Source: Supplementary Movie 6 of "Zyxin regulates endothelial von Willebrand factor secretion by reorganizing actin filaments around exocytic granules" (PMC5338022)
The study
The authors ask whether the focal adhesion protein zyxin has a role in the release of von Willebrand factor from Weibel–Palade bodies (WPBs, secretory granules of endothelial cells), using cultured human endothelial cells and mice, and they look at cortical actin near the granules.

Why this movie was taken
It shows human umbilical vein endothelial cells (HUVECs) given a lentivirus expressing shRNA against zyxin; no control cell is shown here. GFP-Lifeact (green) labels actin filaments; mCherry-PSL-lum (magenta), the luminal part of P-selectin fused to mCherry, labels WPBs. Single panel, high-NA TIRF-SIM, which images close to the plasma membrane. The methods say imaging began 5 min after stimulation; the matching figure used forskolin, which raises cAMP, but this caption does not name the stimulus. Frames are 3 s apart; the printed clock runs 00:00 to 03:42 (min:s). The caption says 120 frames; this file has 75. Scale bar 1 µm.

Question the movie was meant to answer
In zyxin-knockdown cells, how do actin filaments near WPBs behave over time, and what happens to the WPBs?

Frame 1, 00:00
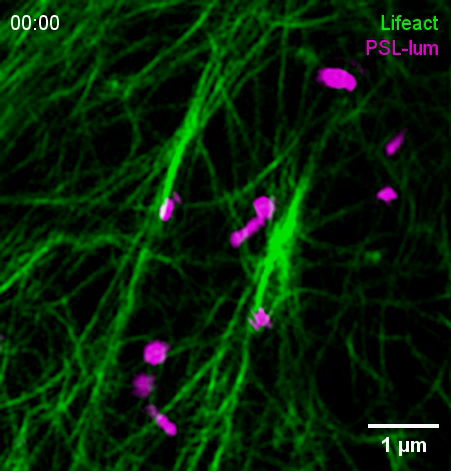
These endothelial cells store von Willebrand factor, the long adhesive protein that captures platelets, in Weibel–Palade bodies (WPBs), often rod-shaped because VWF is packed in them as tubules. When a secretagogue raises calcium or cAMP, WPBs fuse with the plasma membrane and VWF unfurls outside. Work in other endothelial preparations gives cortical actin two roles: it anchors granules and limits their access to the membrane, and actomyosin can assemble around a fused granule and help squeeze its content out. Zyxin binds actin regulators such as VASP and α-actinin, so knocking it down tests whether it organises actin at the granules. PSL-lum marks the granule lumen, so its sudden loss could report release, although a granule leaving the thin TIRF layer would also fade.

At the start of the recording, probably minutes after stimulation, the cortex still holds a fine filament mesh and thick bundles, so reduced zyxin has not abolished actin assembly. About ten WPBs lie near the membrane, some rod-like, others rounder, which could mean short, end-on or already altered granules. Several touch or overlap filaments, two at the ends of bright bundles, but none has a clear actin ring or coat. All still hold luminal marker; one frame cannot show whether any has fused.

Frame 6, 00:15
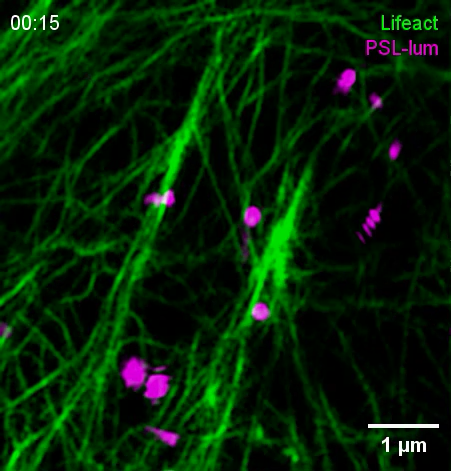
The WPBs are still mobile and hold their cargo; this interval shows jostling and tilting more than clear release. The granule at the end of the left bundle slips alongside it, then swings to lie across it, so that contact is not a rigid anchor. The one below the thick central bundle barely moves and may be tethered. One near the right side shifts about 0.4 µm and finally looks striped, probably from moving during the SIM exposure.

The rod beside the central round WPB loses most of its PSL-lum signal between 3 and 6 s. A faint elongated remnant persists, so it may have tilted out of the TIRF layer, although partial release is possible. The largest WPB becomes compact just as quickly, as a rod turning end-on would. In the lower pair, both granules are bright by 00:15, so the dimmer one has probably come closer to the membrane.

Fine filaments rearrange while thick bundles persist, and no actin ring or coat forms on any granule, including the fading rod.

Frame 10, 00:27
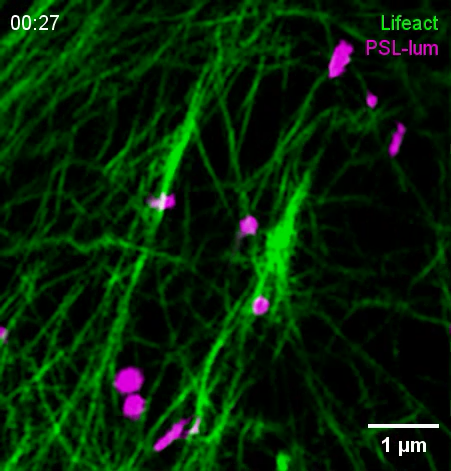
The WPBs keep switching between stationary and mobile states, and the PSL-lum losses in this interval look more like movement than VWF release. The striped granule vanishes from its place after 00:15. Faint stripes, then a broken shape, and finally a fragment beside the lower rod lie roughly on one line toward that rod. If these are one granule, it covered about 4 µm in 9 s, probably hauled by a microtubule motor (microtubules are unlabelled). A small granule near the upper right dims at 00:18 and returns almost in place by 00:27, as dipping in and out of the TIRF layer would produce. Its two neighbours lengthen from compact to rod-like, so they were probably rods seen nearly end-on.

The lower pair pivots around each other and stays round and bright. The better separated member measured about 0.35 µm across, whereas the rods here are about 0.15–0.3 µm wide, so end-on rods are the less likely reading. Naturally round WPBs would fit, and so would fused ones: other work shows that WPBs collapse from rods into swollen spheres on fusion and can then keep their VWF (PMC4169479). The pair was round from the start, so no collapse was seen. The granule below the central bundle remains in place while the bundle leading away from it sharpens. Still no WPB acquires an actin ring or coat.

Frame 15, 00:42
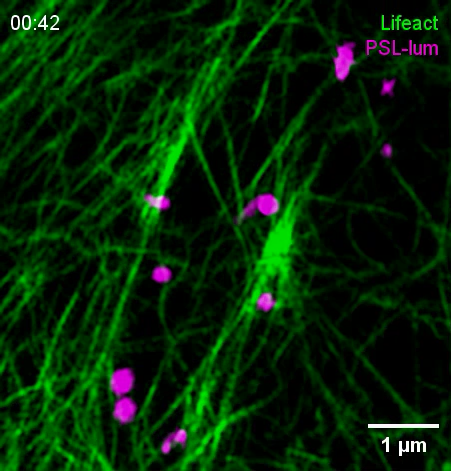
The WPBs keep exchanging between the membrane layer and the deeper cytoplasm, and none shows a clear release. A granule appears fully bright within 3 s at 00:39, between the two bundles and beside a fine filament already there at 00:36. It was probably delivered from below and stays close by at 00:42, perhaps caught by the cortex.

The central round WPB moves about 0.4 µm, mostly after 00:39, and its faint tail travels with it and brightens. This weakens the earlier partial-release reading: the fading rod is probably joined to this granule, tilting in and out of the TIRF layer.

Toward the upper right, a rod shrinks to a dot over several frames, as tilting or withdrawal would produce, while its small neighbour jumps back and forth. The granule below the central bundle stays put.

A compact actin patch at the lower edge disperses by about 00:36; it carries no luminal marker, so its link to exocytosis is unknown. No visible WPB gains an actin ring.

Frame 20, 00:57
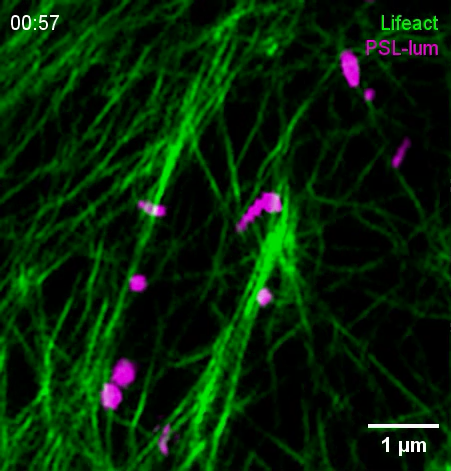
The WPBs are still being moved and reoriented rather than visibly emptied. The central granule's faint tail brightens through the interval until head and tail form one curved, well-filled rod. This makes the early partial-release reading unlikely: the fading was probably one long WPB tilting out of the TIRF layer. The granule on the left bundle shows the same reversibility, turning compact from 00:45 to 00:51 and rod-like again by 00:57.

The recently arrived granule drifts about 0.4 µm to the left bundle and slows there, perhaps caught by its filaments. The lower pair moves together around 00:54, blurring into stripes, then reappears bright with one member against the bundle. The small rod below this pair breaks up and dims, so movement, withdrawal or release all remain possible.

The dense central actin patch narrows into straighter parallel cables, perhaps by filament zippering or myosin pulling, so bundling continues despite zyxin knockdown. The adjacent WPB stays at its flank. Overlap with bundles is common, but no granule gains an actin ring.

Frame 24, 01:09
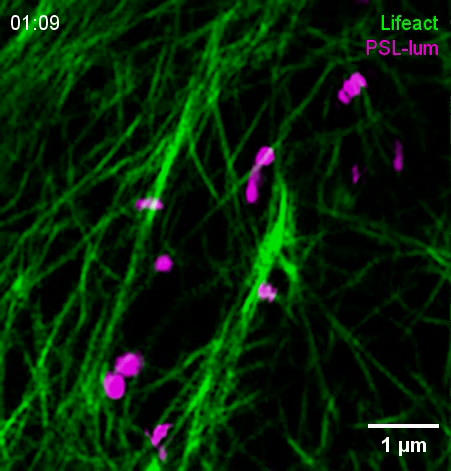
The WPBs are still held by reversible contacts and moved in short bursts, without clear release. The long central granule stays at the tip of the central actin bundle until 01:03, then pulls away, mostly between 01:06 and 01:09, travelling about 0.6 µm and swinging its tail. It now lies against a thin filament with two filled ends and a narrow waist. This could be one rod bowed out of the TIRF layer, but it reopens the possibility of two linked granules.

The granule that had slowed at the left bundle leaves after 01:03, so any capture there was brief. The lower rod almost vanishes at 01:00 but is bright again by 01:03, making release an unlikely cause of its dimming, unless another granule replaced it.

The lower pair stays round and full, and the WPB beside the central bundle stays put as a nearby actin spur sharpens. A bright actin patch appears beside the lower rod, but no granule is encircled.

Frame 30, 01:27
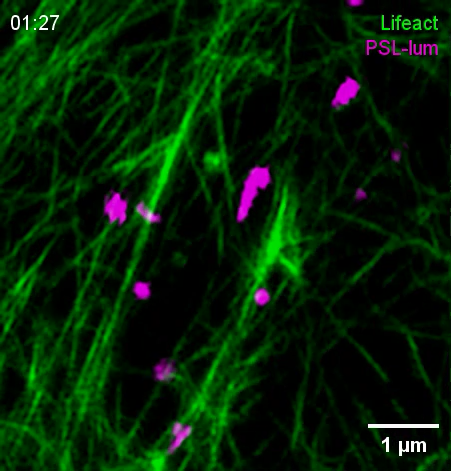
The lower pair of WPBs breaks apart as one granule is carried off, so the two were neighbours held loosely rather than one fused compartment. The pair is still together at 01:18. By 01:24 one member has crossed to the far side of the left actin bundle, and it covers about 2.5 µm in 9 s, probably on a microtubule motor passing beneath the bundle, although myosin transport is possible. Such a run makes it unlikely that this round granule was joined to the plasma membrane, so a round shape here does not by itself mean fusion. The partner stays full until 01:24, then shifts about 0.6 µm and dims with a filament overlapping it; withdrawal from the TIRF layer or early release would both fit.

The long central granule fills its narrow waist within 3 s and stays continuous, favouring a single bending rod over two linked granules. The left-bundle granule again turns compact, then rod-like, while keeping its contact.

A small round actin patch grows between 01:24 and 01:27 about 0.7 µm from the central granule. It holds no luminal marker, so it could be an endocytic patch or actin on an already emptied granule. No filled WPB is encircled.

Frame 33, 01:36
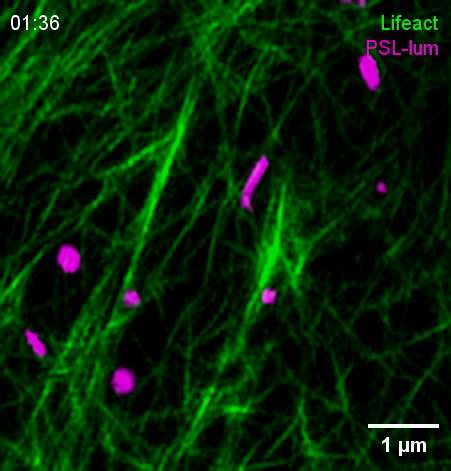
The partner left behind when the lower pair split has regained most of its PSL-lum signal by 01:33 and lost its overlapping filament, so its earlier dimming was probably withdrawal from the TIRF layer rather than release. The left-bundle granule slides about 0.4 µm along its actin and aligns with it by 01:33. The round actin patch has dispersed by then, lasting only seconds, still without luminal marker.

Between 01:33 and 01:36 the actin pattern changes about as much as it does over some 25 s elsewhere in this movie, and most granules change with it. Frames are probably missing here, so the clock undercounts and no speed can be read across this step. On the far side of it, the left-bundle granule and the lower rod are both gone, and one filled rod lies beyond the left bundle. It could be either granule carried over 2 µm, or a new arrival. At least one loss is thus unexplained, by withdrawal or by release, and the longest contact with the left bundle has ended unseen.

The central bundle still keeps its WPB, and no lasting ring forms.

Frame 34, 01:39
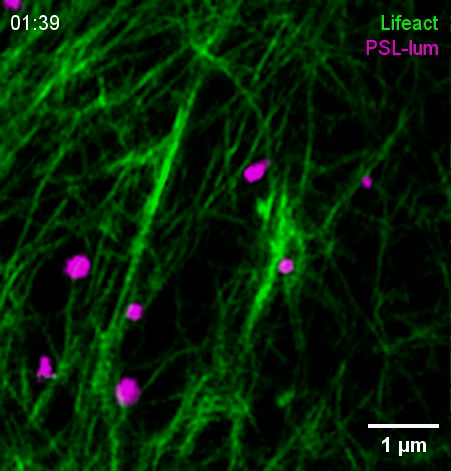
The WPB at the central actin bundle is still with that bundle, but about 0.5 µm farther along it and now beside its dense core. The actin mesh differs from 01:36 as much as it would after roughly half a minute elsewhere in the movie, so this is probably another gap in the recording and not a single 3 s step. The dense core does not shift with the granule by a similar amount, so the two were not simply carried together. The granule may have slid along the bundle, or let go and been caught again, while the neighbouring spur was lost or merged. A loose tether to the bundle fits, but the gap hides how the granule moved.

Other changes fall in the same gap. The long central rod has become a compact body with a small tip, as tilting out of the TIRF layer would produce. The filled upper-right WPB is gone without a remnant; with so much time possibly missing, withdrawal, transport and release all remain possible. The lower-left rod is irregular where it meets filaments, probably through movement during exposure.

Lifeact overlaps one edge of the round granule left from the lower pair, but no WPB is encircled.

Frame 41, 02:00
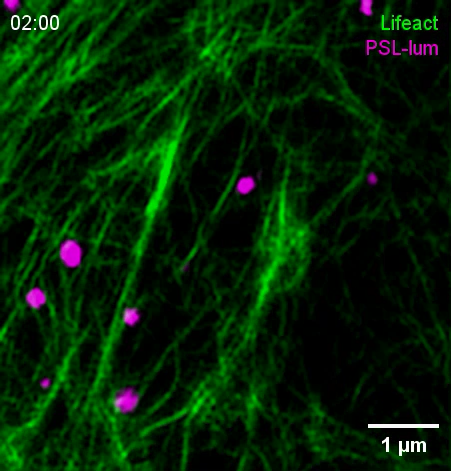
The WPB at the central actin bundle, the most persistently held granule so far, is lost from the membrane layer within 3 s. It shifts back and forth slightly, overlaps dense Lifeact at 01:45, and is gone at 01:48 with no remnant. It was still small and compact in its last frame, so the swelling into a sphere that accompanies WPB fusion in other work (PMC4169479) was not seen, and actin around the site did not rise. A striped, moving granule appears about 3 µm away at 01:48, and a filled one later sits at the upper edge of the field. Transport or withdrawal is therefore more likely than VWF release, which is not excluded. The bundle outlasts its granule, so it did not depend on it. A loose actin arc beside the site was already present before the loss.

The actin jumps again between 01:48 and 01:51, as if about 15 s were missing. The long central rod splits into two spots at 01:48, probably from motion during exposure, then becomes compact. The lower-left rod shrinks, re-extends and shrinks again; a round granule appears above it at 02:00, probably from deeper cytoplasm.

The round granule left from the lower pair slides into a fork of filaments, so Lifeact borders much of its edge from 01:54. No closed ring forms and it keeps cargo. Another WPB steadily flanks the left bundle.

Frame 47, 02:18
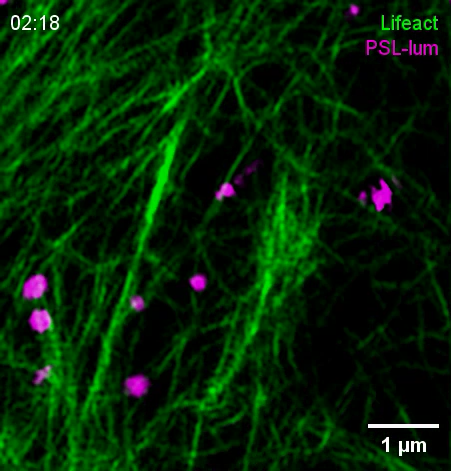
The WPBs are still being delivered to and reoriented near the membrane, and none is clearly emptied. Between the two main bundles a faint PSL-lum spot brightens over about 12 s, looks striped at 02:15 and is compact and filled by 02:18, as a granule rising or tilting into the TIRF layer would. A larger, irregular granule appears near the small right-hand one within 3 s, probably still moving during exposure; its source is unclear.

The long central granule stays compact until 02:15, then its head shrinks and a faint beaded tail appears, more likely renewed tilting than release. The lower granule fragments at 02:12 but is whole again by 02:15, so that was motion.

The two granules left of the left bundle draw together, the upper one drifting about 0.7 µm as neighbouring filaments rearrange, perhaps carrying it. Lifeact overlaps one edge of the lower one from 02:03, but without encircling it.

The central bundle splays and its loose arc dissolves without contracting, further weakening the case for a ring around a fused WPB.

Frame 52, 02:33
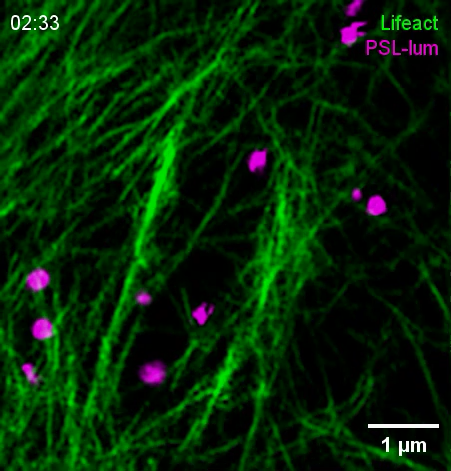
The WPBs that came up into the membrane layer are settling and filling, and all those visible at 02:18 still hold cargo at 02:33. The irregular granule on the right is round by 02:21 and then stays nearly still, confirming motion blur, while its small neighbour brightens. The long central granule moves about 0.6 µm toward its former tail, most of it in one jump between 02:24 and 02:27, then shows a short trailing tail beside the central bundle: again one rod tilting while it moves. Another granule arrives near the upper edge within 3 s.

The small lower-left rod swings through a large angle, so it is probably held loosely, while the round pair above it separates slightly, showing no lasting link.

Actin knobs form on the left bundle from about 02:21 and are mostly gone by 02:33. They carry no luminal marker, so they may be branched actin or endocytic patches. A forked filament touches the restless granule between the bundles from 02:30 without enclosing it. The splayed central bundle tightens again, so bundling is reversible; no WPB gains a ring.

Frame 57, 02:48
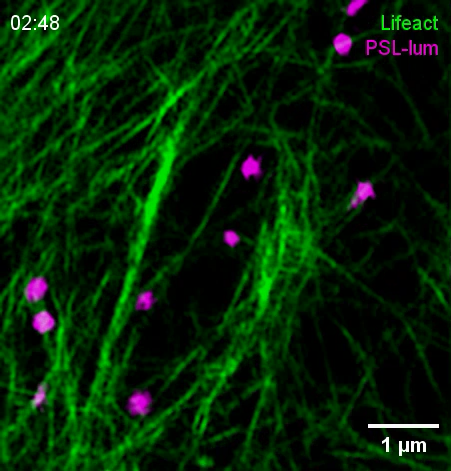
The WPBs stay loosely held and full of cargo, and short runs still account for their changes better than VWF release. The restless granule between the bundles leaves the forked filament by 02:36, lingers near it, then jumps about 0.8 µm toward the central bundle between 02:45 and 02:48. The filament curves toward the large granule below, then straightens and fades as that granule drifts about 0.5 µm away, so it captured neither granule lastingly.

On the right, the larger granule shifts beside its small neighbour until both look like one rod with a faint tail at 02:48. They may be two touching granules or one bent rod; fusion with each other is possible but unproven. The lower-left rod dims at 02:36, refills by 02:42 and swings again, arguing against its release.

The two granules left of the left bundle draw closer again, and Lifeact now overlaps much of the lower one's face. That could be early actin recruitment, but a filament crossing it is equally likely: no rim forms and its cargo stays bright.

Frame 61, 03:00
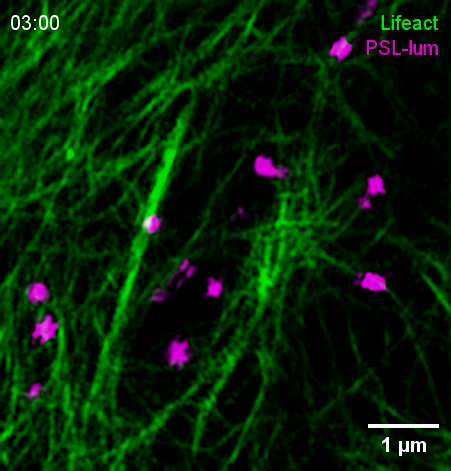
The WPBs enter a burst of transport and delivery, again with no clear release. The granule that had stayed beside the left bundle since at least 01:39 keeps its cargo until 02:57, then becomes broken streaks at 03:00. The streaks and a fainter spot farther on lie in one line along a thin actin filament, spanning about 1.6 µm. This suggests a run during the SIM exposure, whereas VWF release would more likely leave a spreading cloud. The track could be that filament or an unlabelled microtubule.

A new granule appears faintly beside the left bundle at 02:54, then brightens as it settles onto it; Lifeact covers only its bundle side, so this looks like docking rather than a ring. Another arrives fully bright on the right by 02:57. The large lower granule jumps about 0.7 µm into the actin-poor gap between 02:54 and 02:57.

The lower-left rod almost vanishes, then returns. The two granules on the far left come closest at about 02:54 and then part slightly, and Lifeact over the lower one falls by more than half, arguing against actin recruitment there.

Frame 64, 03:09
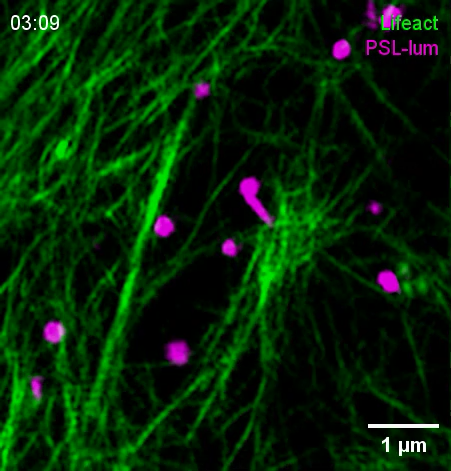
One WPB now completes a long run, which confirms that the streaks at 03:00 were transport and not VWF release. It is striped in the actin-poor gap at 03:03, reappears higher at 03:06 and slows near the tip of the left bundle by 03:09. If it is one granule, it covered about 2.7 µm in 9 s, probably on an unlabelled microtubule. On the far left, one of two touching granules also leaves, with streaks at the field edge at 03:06.

The right-hand pair was probably two touching granules, because a gap opens by 03:03. The larger then dims at 03:06 and is gone by 03:09, drifting only slightly. With no spreading cloud or actin ring, withdrawal and release both remain possible.

The long central granule extends its tail into a filled rod pointing at the central bundle. The newcomer on the left bundle slips to its flank, so that overlap was brief. Actin puncta appear beside the lower-right granule by 03:09, and a patch enlarges at the upper left; neither encloses PSL-lum.

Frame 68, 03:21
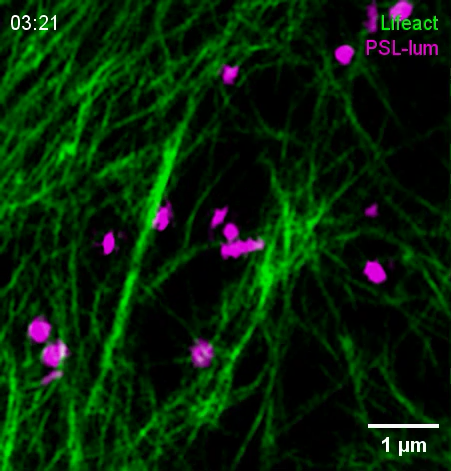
The WPBs are in another burst of motion and delivery, and all those tracked from 03:09 appear to keep PSL-lum. Between the main bundles, the long central granule and its small neighbour break into shifting fragments at 03:15–03:18. By 03:21 three filled bodies lie there, including a rod touching the central bundle. A third granule may have surfaced, or the long granule may have been two linked ones after all, so my single-rod reading is less secure.

Left of the left bundle, a barely visible spot at 03:09 becomes a bright, irregular granule by 03:15, suggesting a rise from just below. On the far left a filled partner reappears by 03:18, possibly the granule that had left. The top granule shuttles about 0.4 µm back and forth.

The upper-left actin patch rounds up, then disperses, and the right-hand puncta largely fade, all without cargo. Lifeact finally mottles the large lower granule where thin filaments meet it, but forms no ring.

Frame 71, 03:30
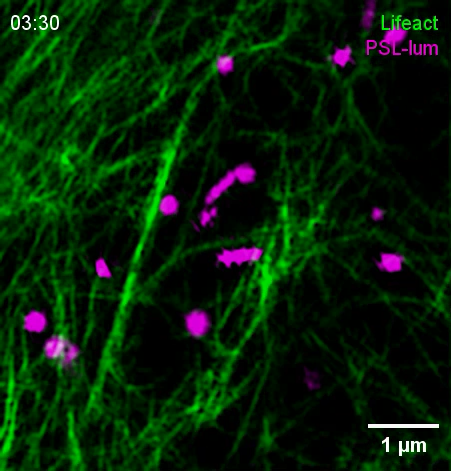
The WPBs keep jostling and reorienting without clear release, and the cluster between the bundles now resolves into three separate granules. The uppermost extends from a compact body into a head and 0.8 µm tail by 03:27 while the other two stay distinct, so earlier tail changes may have mixed neighbouring granules. The rod below pivots about the end on the curved thin filament while its bundle-side end swings, suggesting the thin filament, not the bundle, holds it.

The large lower granule loses its Lifeact mottling by 03:30 as it moves about 0.4 µm, so that contact was transient. On the far left, Lifeact covers more of the lower granule, which looks two-lobed with a dark gap at 03:30. The small rod swinging against it could explain this; actin recruitment remains possible, but no ring forms.

A granule appears at the lower right at 03:24, travels about 1 µm and dims as it goes, more like withdrawal than release.

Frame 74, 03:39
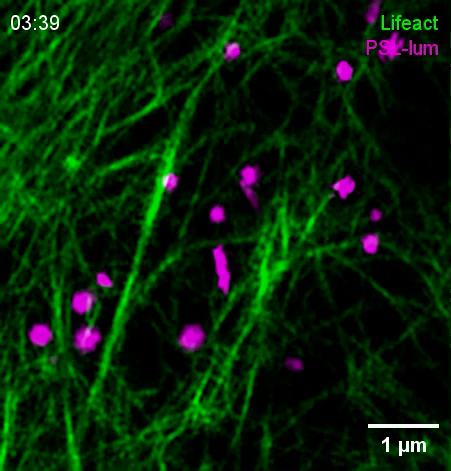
The WPBs are still arriving and reorienting without clear release. On the far left, the two-lobed body at 03:30 was probably two touching granules: they separate at 03:33, and the lower one, then faint and overlapped by Lifeact, refills by 03:36. That recovery argues against both emptying and a lasting actin coat.

Between the bundles, the lowest rod swings away from the central bundle within 3 s and then hangs from the curved thin filament by its upper end, supporting a loose tether there. The uppermost granule's tail shortens and dims, then reappears pointing toward the central bundle, as a rod tilting about its head would. A filled granule surfaces on the right by 03:33 and stays; by 03:39 its edge meets a thin cable from the central bundle, which could help hold it.

The left-bundle granule slides about 0.3 µm along its actin, with Lifeact over only the bundle side. The dim lower-right granule persists, so it has not been released. No ring forms.

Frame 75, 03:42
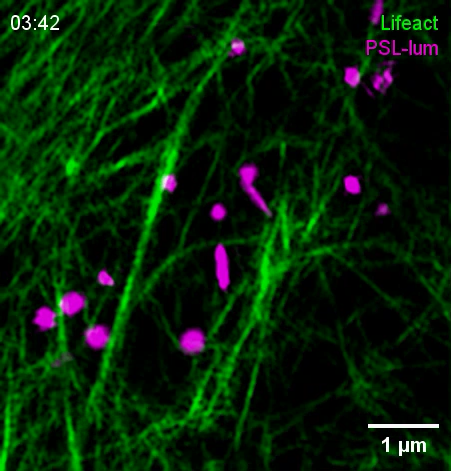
The WPBs end the recording mostly full and still mobile, with two more losses unexplained. A bright granule on the right disappears within 3 s without a remnant, cloud or ring, and the dim lower-right one goes too; release or withdrawal could explain either.

On the far left, the upper granule shifts about 0.2 µm and its Lifeact overlap switches sides, from the filament it left to the one it now touches. Its lower neighbour moves against the left bundle and loses most of its overlap. Both changes point to passing filaments rather than a coat. The uppermost granule between the bundles refills its tail toward the central bundle, supporting a tilting rod, while the right-hand newcomer loses its cable contact, so any hold was brief.

Across the movie, this zyxin-knockdown cell kept dynamic bundles and fine actin but formed no sustained ring around a WPB. That fits a role for zyxin in organising actin at granules, but without a control or a clearly identified fusion, it cannot establish one.

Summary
Endothelial cells keep VWF in WPBs, which reach the plasma membrane along the cytoskeleton and through cortical actin. In other work, actin both restrains WPBs and can form a ring that helps expel cargo after fusion. Here, zyxin-depleted HUVECs kept bundles and a constantly rearranging fine mesh. WPBs alternated between loose holding and short runs: about 2.5 µm by 01:27 and 2.7 µm by 03:09, probably on unlabelled microtubules, which carry long-range WPB movement in other HUVEC work (PMC4760305). Most contacts with actin were brief. The longest was at the central bundle, lost at 01:48. Many apparent losses of PSL-lum reversed within seconds, as tilting or leaving the TIRF layer would produce (lower rod, 01:00–01:03; far-left granule, 03:33–03:36). Several granules vanished for good, including at 01:36–01:39, 01:48, 03:09 and 03:42, with release and withdrawal both possible. Granules also kept arriving, so about fifteen lay near the membrane at 03:42, against about ten at the start. Most were still full.

The actin pattern jumps at 01:33–01:36, 01:36–01:39 and 01:48–01:51, as if tens of seconds were missing. The clock probably understates the real time, and changes across those steps have no reliable speed.

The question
The movie answers this partly. Around the visible WPBs, actin filaments crossed, touched and left within seconds to tens of seconds, or granules sat against a bundle, and none formed a sustained ring or coat (compare 00:00, 01:09, 03:09 and 03:42). Lifeact overlap usually covered one side, or switched sides as the granule moved (far left, 03:39–03:42). Actin did not rise around the granules lost at 01:48, 03:09 and 03:42. In the study's forskolin-stimulated companion movie without zyxin knockdown, a round, full WPB empties over about 9 s while actin around it rises two- to threefold. In another companion movie, zyxin lies within an actin ring that lasts over 30 s. The difference fits a need for zyxin, but it is a comparison of single cells. Even in normal cells only some fusions recruit a ring, depending on the stimulus (PMC6166140).

Most WPBs moved, reoriented and kept their marker, and no fusion was identified with confidence. In the companion single-granule movie of a zyxin-depleted cell, fusion shows as a rod turning into a bright sphere within 3 s, which then fades over more than a minute with no ring. No lasting change of that kind was caught here. The missing rings could therefore simply reflect absent fusion, and this movie alone cannot attribute them to zyxin loss.

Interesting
Small actin patches without PSL-lum formed and dispersed within seconds to tens of seconds (near 01:27, 02:21–02:33 and 03:09–03:18). Their presence is fairly certain; their identity is not. They could be endocytic patches or actin on already emptied granules. Imaging clathrin, Arp2/3 and a WPB membrane marker such as Rab27A would separate these.

Round granules of about 0.35 µm, wider than most rods here, were present from the start and kept their cargo. They could be naturally round WPBs, or fused ones that collapsed but retained VWF. One member of the lower pair ran 2.5 µm, which argues against fusion for that one, and similar full, round granules occur in the companion movie without knockdown. My confidence is low for the others. A pH-sensitive luminal marker, an extracellular dye and correlative electron microscopy would test them.

The central bundle splayed and reformed, while the left bundle largely persisted. The difference is clear; its cause is a guess. Because zyxin helps repair broken stress fibres (PMC11118565), the central one may be failing under tension. Control and zyxin-rescue cells, with α-actinin or myosin imaging and laser cutting, would test this.

